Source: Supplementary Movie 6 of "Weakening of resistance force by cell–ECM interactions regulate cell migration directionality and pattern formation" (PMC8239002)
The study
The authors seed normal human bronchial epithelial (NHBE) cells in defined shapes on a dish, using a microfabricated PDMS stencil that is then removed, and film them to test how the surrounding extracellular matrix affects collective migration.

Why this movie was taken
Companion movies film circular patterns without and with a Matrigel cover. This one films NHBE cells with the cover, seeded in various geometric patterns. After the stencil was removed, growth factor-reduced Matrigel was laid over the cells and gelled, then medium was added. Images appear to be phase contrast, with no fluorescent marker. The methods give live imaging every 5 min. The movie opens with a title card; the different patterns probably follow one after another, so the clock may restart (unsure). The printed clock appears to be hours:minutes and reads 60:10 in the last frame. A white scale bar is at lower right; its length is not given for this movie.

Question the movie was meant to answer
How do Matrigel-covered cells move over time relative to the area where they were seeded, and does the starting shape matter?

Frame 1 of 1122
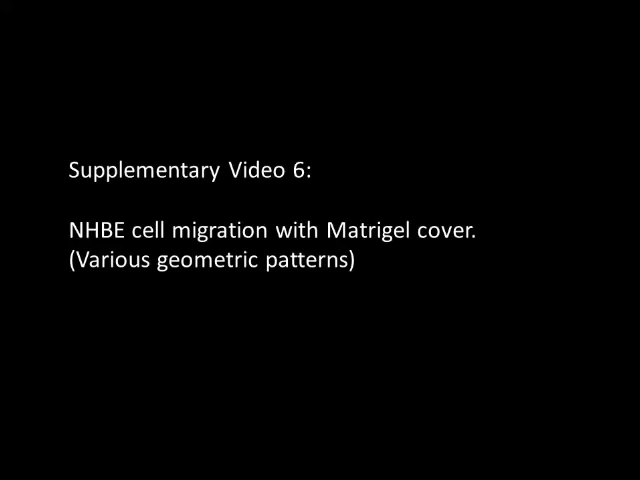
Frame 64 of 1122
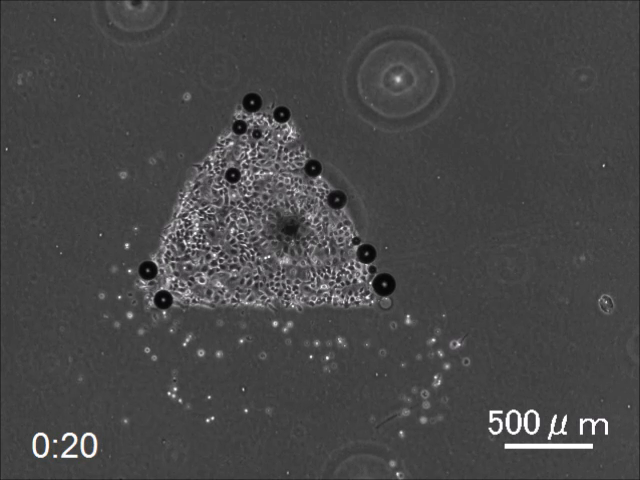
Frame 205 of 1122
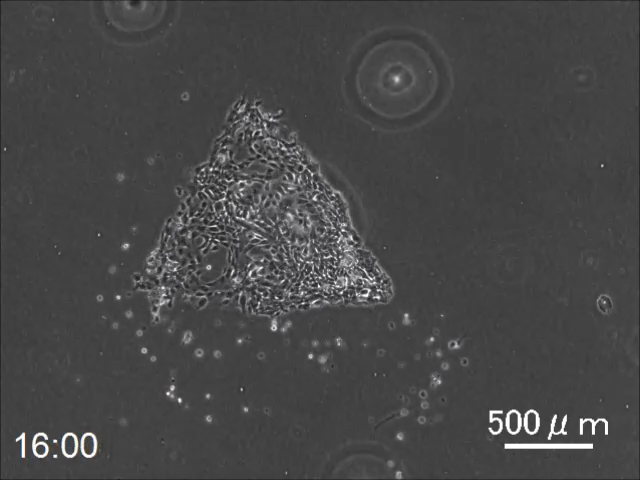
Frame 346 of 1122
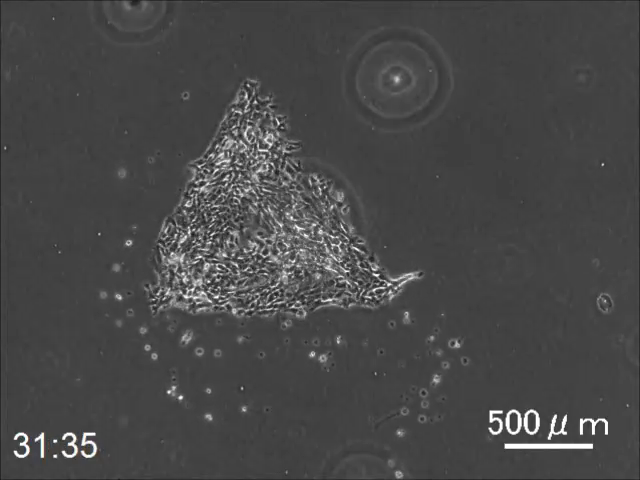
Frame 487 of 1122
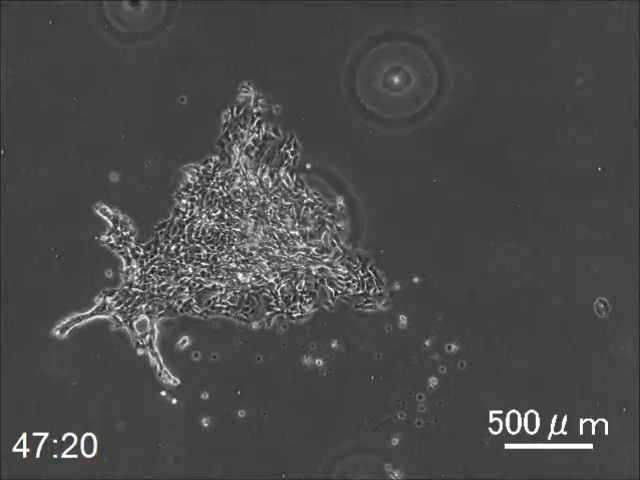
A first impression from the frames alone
Confluent colony tears open, then rebuilds to nearly its seeded outline. Seen: a nearly confluent triangle is holed by 4:00. By about 11:05 a notch almost cuts the apex from the base. By 14:40-16:00 the flank is mostly rebuilt near its original line, while the bare dish beyond stays empty. Established: contractile epithelia can retract from a substrate ('active dewetting'). Inference: cells here retract and respread, and the respreading stops at a remembered boundary. That memory could be deposited laminin-332 or fibronectin, or a cell-shaped space under the gel. This footprint memory is the most distinctive behaviour in the movie.

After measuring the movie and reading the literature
Torn cell sheets refill their original outline
Airway cells under a gel pull apart within hours and then spread back over the ground they had left, usually stopping near their starting outline; the paper itself reports this as a return "as if they had a memory" and shows fibronectin left behind on vacated ground.

A triangle of human airway cells covered with Matrigel tears and then refills. Holes open inside the nearly unbroken sheet within hours, and the left flank gives way into a deep notch. Against a line fitted to the seeded flank, the notch is 445 um deep at frame 165. By frame 205 no row lies more than 50 um inside the line. The stage drifts a pixel or less. At least about 400 um of chord remains, so 'almost cut off' is too strong, and other parts of the flank reopen later.

The cycle occurs in all three covered NHBE colonies measured: triangle, strip and circle. Counting separate refills, 28 of 39 stop within 30 um of the seeded line, 4 go further and 7 fall short. By colony that is 3 of 3 in the triangle flank, 23 of 31 in the strip and only 2 of 5 in the circle. Neither of two uncovered colonies retracts; both run past their outline freely. Covered MDCK change little.

Is the outline itself remembered? The tests that would settle this, removing the matrix or imaging a gel cavity, cannot be run on these movies. The measurements are mixed. In the strip, bare ground is retaken at 0.31-0.41 per hour inside the line and 0.13 just outside. In the circle, triangle and covered MDCK the step at the line is weak or absent. Edges slow gradually, starting inside the line. The circle overhangs one side by 12-14% of its seeded area while the other side is bare. A soft, temporary barrier fits better than a fixed border, and plain sloshing of a crowded sheet remains possible.

The cause is taken from the paper, not from these pixels: fibronectin stays where cells have left, cells turn back at fibronectin borders but cross a control border, moving cells carve gel tunnels, and circles spread toward weakened gel. Dewetting is untested; the authors propose chemotaxis and squeezing.

None of this is new. The paper cites this movie for cells 'consistently returning to the original geometry ... as if they had a memory', and Supplementary Fig. 1a shows collapse and recovery of a triangle and a strip. Single epithelial cells also turn back at the edge of their own footprint (PMC8257581). What remains is a small qualification: the text says no cells left the Movie 5 circle in 24 h, whereas its edge measurably did. That rests on one colony.

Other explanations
The first two divide the best explanation's 70% and are not separable here.
1a. Gel resistance or a cell-shaped space dominates (about 40%). FOR: uncovered cells show no barrier (2 of 2 colonies); Fig. 6. AGAINST: Fig. 1e,g show a fibronectin border acting without gel.
1b. Deposited fibronectin dominates, or the two are about equal (about 30%). FOR: Fig. 1b,e,g. AGAINST: uncovered colonies freely leave their own ground. Laminin-332 is untested.
2. Sloshing of a crowded sheet with about enough cells to fill its start area, no marked line needed (about 20%). FOR: gradual slowing, overhang of the circle, weak or absent step in 3 of 4 covered patterns. AGAINST: sharp step in the strip, rebuilt straight edges, 4 overshoots in 39.
3. Stencil or coating residue defines the line (about 8%). FOR: Reviewer 1 raised a coating artefact for the triangle. AGAINST: uncovered cells cross their outline freely. Authors answer with inhibitor-activator chemotaxis.
4. Bubbles or gelation (about 2%): bubbles lie mainly at the edge, holes open mainly inside.
Separate question, the cause of tearing: active dewetting is possible but untested; the authors propose chemotaxis toward tips and squeezing by gel and neighbours. Drift and splicing are excluded.

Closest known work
PMC8239002 (opened; the source): same movie, behaviour, memory idea and both mechanisms. It does not plot edge position against the seeded line, count refill episodes or test laminin-332. PMC8257581 (opened by passages), the nearest other paper: single MDCK, Caco2 and some RPE1 cells turn back at the edge of visited ground, and MDCK leave fibronectin and laminin; differs in being single cells on micropatterns without gel. The source's ref. 35 on chemotaxis was not found; tissue dewetting searches found no relevant open paper. Left as new: only the counts (28/39 near the line, 4 over) and the circle's early overhang.

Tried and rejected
Earlier count of 55 of 64 strip recoveries came from neighbouring rows and is replaced by separate episodes. Whole-triangle outline curves: hull distorted by debris under the base, replaced by the fitted left flank. First drift check used a black title frame, redone with an imposed shift. Drift as cause of the circle's overhang: 0.2 px or less. Threshold as its cause: 13.3-14.0% outside at frames 191-209 over four thresholds (11.6% with a convex outline). Left-flank values after about 35 h are branches and were not used.

